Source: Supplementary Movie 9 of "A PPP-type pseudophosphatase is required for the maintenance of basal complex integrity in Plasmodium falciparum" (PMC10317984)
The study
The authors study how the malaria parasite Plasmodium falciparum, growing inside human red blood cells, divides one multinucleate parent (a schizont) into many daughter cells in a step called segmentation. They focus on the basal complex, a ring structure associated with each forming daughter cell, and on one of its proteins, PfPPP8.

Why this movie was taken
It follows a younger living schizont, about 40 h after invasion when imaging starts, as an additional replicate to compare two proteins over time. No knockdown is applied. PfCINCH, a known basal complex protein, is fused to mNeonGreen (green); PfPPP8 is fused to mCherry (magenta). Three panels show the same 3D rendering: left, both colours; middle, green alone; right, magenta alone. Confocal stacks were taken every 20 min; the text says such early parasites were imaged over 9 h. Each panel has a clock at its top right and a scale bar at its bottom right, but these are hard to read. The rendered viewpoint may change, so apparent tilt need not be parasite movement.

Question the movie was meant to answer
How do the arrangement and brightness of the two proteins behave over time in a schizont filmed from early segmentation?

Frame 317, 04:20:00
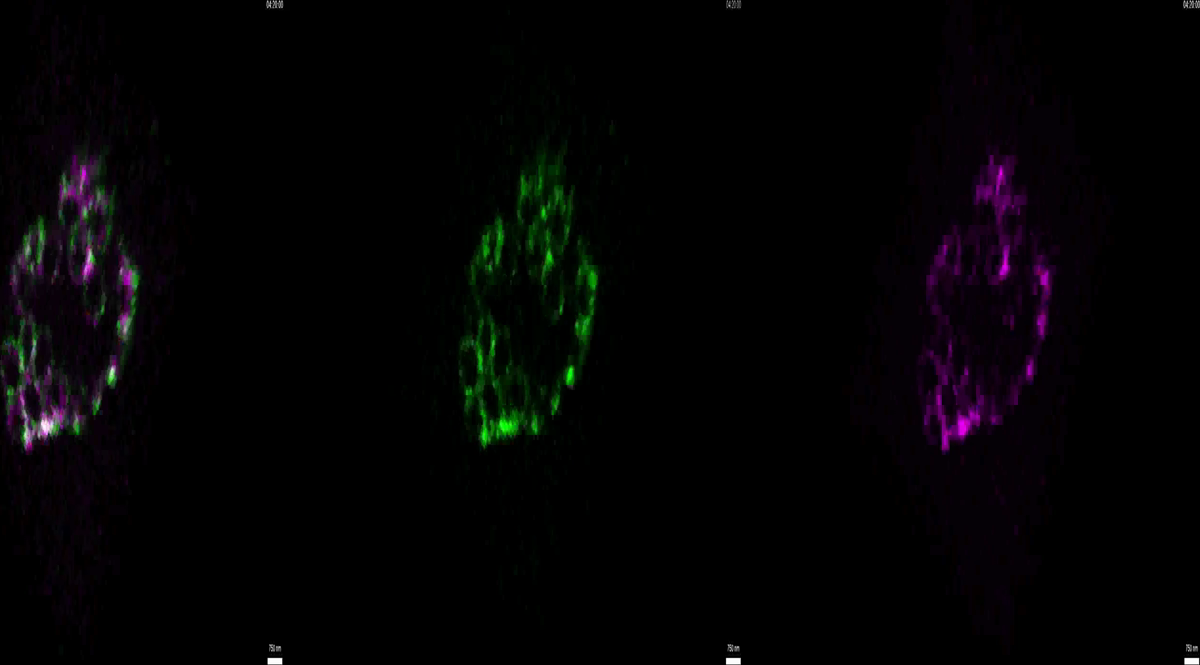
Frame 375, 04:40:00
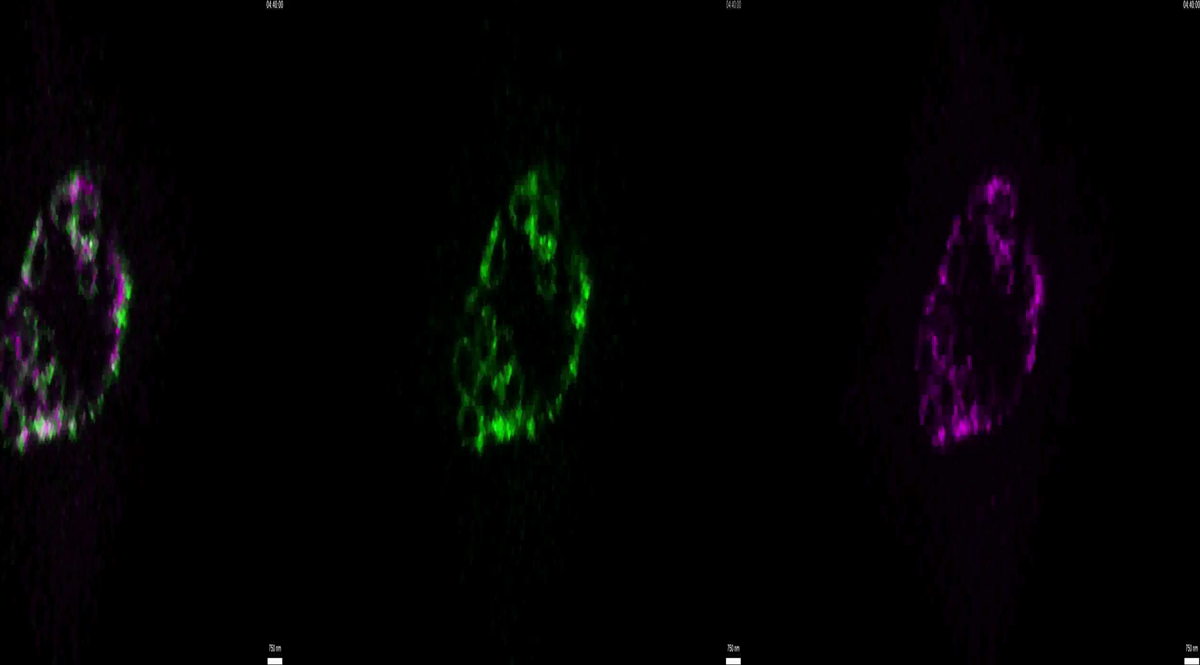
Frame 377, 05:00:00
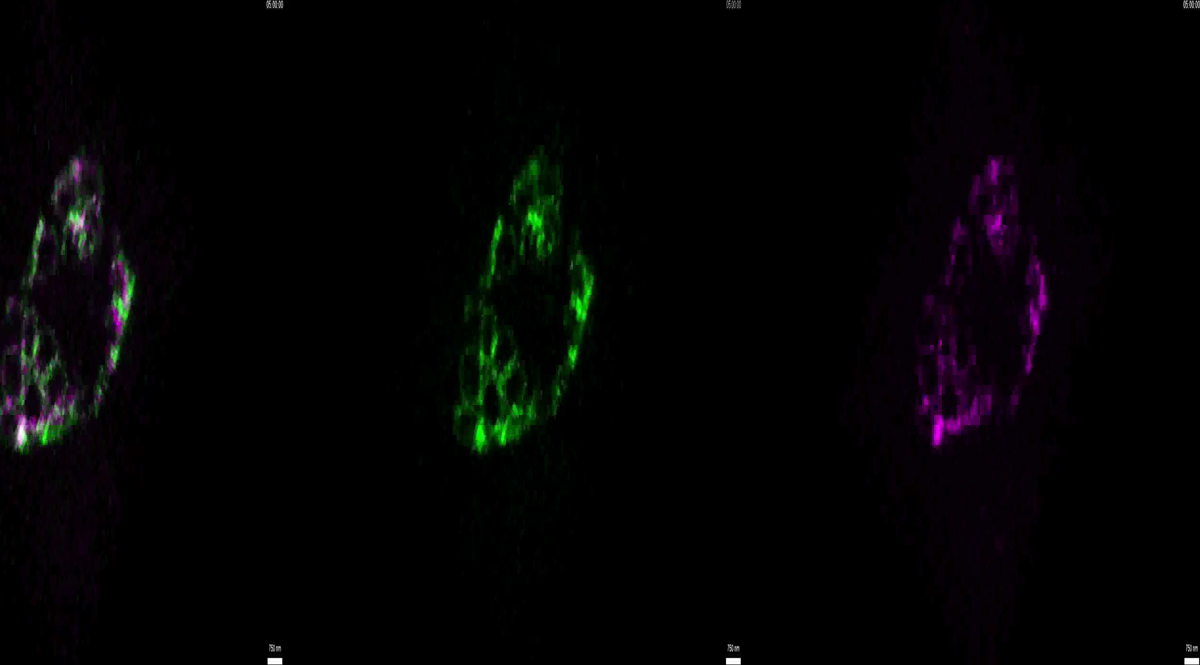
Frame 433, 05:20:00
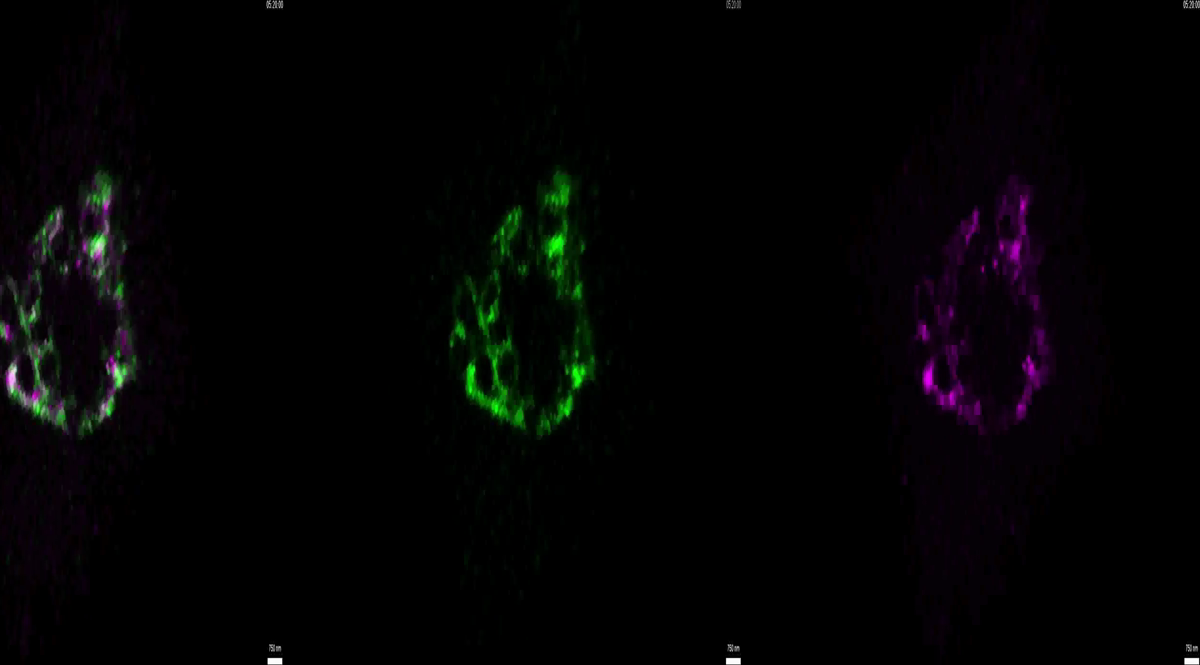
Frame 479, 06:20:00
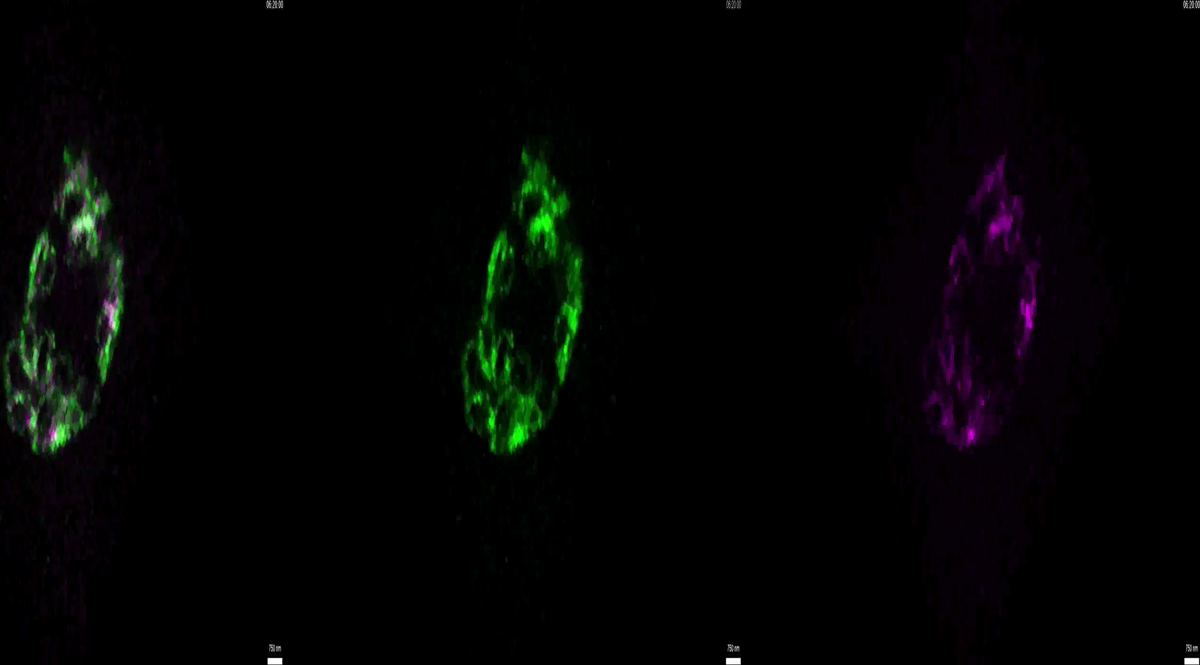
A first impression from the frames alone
PfPPP8 signal peaks and then declines while PfCINCH keeps rising on the same set of rings. Seen: PfPPP8 is brightest near 04:20 in untilted views and then becomes dim and patchy, while PfCINCH climbs until it saturates the display by about 08:00. The two proteins start with similar layouts, so a single recruitment programme does not explain the late divergence. Inference: PfPPP8 may be an expansion-phase component that leaves, turns over or is degraded before contraction, while PfCINCH is structural and accumulates. mCherry bleaching is a real alternative within this movie. A late PfPPP8 fall in the swapped-tag movie, as recorded in my summary, makes bleaching a weaker sole cause.

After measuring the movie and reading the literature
One ring protein fades while its partner brightens
In a dividing malaria parasite, the ring protein PfPPP8 builds up, dips and levels off while its partner PfCINCH keeps brightening; the paper already plots this and shows in other parasites that PfPPP8 is lost as the rings contract.

Dividing malaria parasites build a basal complex ring on each daughter. This movie follows two ring proteins, PfCINCH (green) and PfPPP8 (magenta), in one young schizont.

What counts against the finding comes first. PfPPP8 dips only about 29% between frames 340 and 480, levels off and turns up at the last time point. The authors' own curve for this parasite returns nearly to its peak. No exposure control exists, so bleaching of the dip cannot be tested from these movies.

The divergence is nevertheless real. On a shared ring mask the PfPPP8:PfCINCH ratio rises from 0.53 to 1.11, then falls to 0.24. Most of that fall is PfCINCH brightening, about 2.7-fold and a lower limit because its display clips. Two brightness bumps are tilt of the rendering.

The large loss is in the other movies: 4 of 4 contracting schizonts, one each in Movies 7, 8, 10 and 11, lose most PfPPP8 while PfCINCH stays bright. It appears in 2 of 2 swapped-tag movies. In Movie 7 an older and a younger cell share every exposure; PfPPP8 falls from 125 to about 14 in one and rises to about 70 in the other. Bleaching is therefore not the sole cause.

Timing was tested with the outline of the PfCINCH signal, a rough proxy. In 3 of 3 movies (8, 10, 11) the steep fall follows shrinkage to about half or less. This does not support the reader's 'before contraction'. Yet slower falls precede clear shrinkage in Movie 8 (202 to 142, then partly recovering) and the older Movie 7 cell (125 to 71), both mCherry. A bleaching contribution to such slow falls, including the Movie 9 dip, is plausible.

Seen: divergence, repeated late loss, tag independence. Untested by me: whether PfPPP8 is degraded or leaves. The paper supports degradation with an immunoblot of arrested schizonts, IFA and expansion microscopy.

The source paper reports and plots the finding: Fig. 6 and Supplementary Figs 9-12, with Supplementary Fig. 11a showing this parasite. Its text calls these intensities 'consistent', understating its plot. Nothing of the main claim is new. Toxoplasma has similarly transient ring proteins, and later Plasmodium work describes other late ring changes.

A small lead is that PfPPP8 may load ahead of PfCINCH: 2 of 3 younger schizonts agree, 1 of 3 disagrees. I rate it low.

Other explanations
1. mCherry bleaching. Sole cause of late loss: about 3%; against it are the Movie 7 neighbour (1 of 1) and swapped tags (2 of 2). Main cause of the modest dip in Movie 9: about 45%. For: gradual early falls occur in 3 of 3 older or late mCherry series (Movies 7 older cell, 8, 9); swapped-tag PfPPP8 shows only a small dip (about 201 to 167 in Movie 11, frames 285-345) that partly recovers to 188. Against: signal recovers in Movies 8 and 9. The needed test, varied exposure or raw-stack bleach correction, cannot be run on these movies.

2. Orientation, focus or rendering causes the dip: about 25%. For: tilt alone changes summed brightness by more than half, and the FIJI curve returns nearly to its peak. Against: several successive falls occur in similar untilted views while PfCINCH rises.

3. PfCINCH rise is only compaction: about 30% as the whole cause. For: inverse relation with ring diameter stated in the paper. Against: masked sum rises 2.7x at roughly constant mask area. Projection and clipping prevent a firm answer.

4. Tag maturation: about 2% for the late loss, since it persists with swapped tags.

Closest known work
PMC10317984 (source, opened): the nearest; same finding, same movie, same proteins. Nothing of the main claim is left as new; only the wording 'consistent' differs from its own plot.
PMC11175456 (opened, passages): PfMyoJ and PfSLACR are depleted from individual merozoites but kept in the schizont; late composition change by relocation, other proteins.
PMC9360017 (opened, passages): Toxoplasma BCC3 and BCC4 are on the daughter basal complex and disappear as division ends; same kind of transient component.
PMC6522492 (PfCINCH): found, not opened.

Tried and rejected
Whole-panel sums (tilt changes them by more than half). Merged panel (out of step with single panels). First mask script ran out of memory, replaced by a check. Outline timing on Movie 9 failed by fragmentation. PfPPP8 removal before contraction as a general claim: not supported by the steep falls in 3 of 3 timed movies, though slower earlier falls in mCherry cells stay unexplained. Bleaching as sole cause of late loss: rejected.

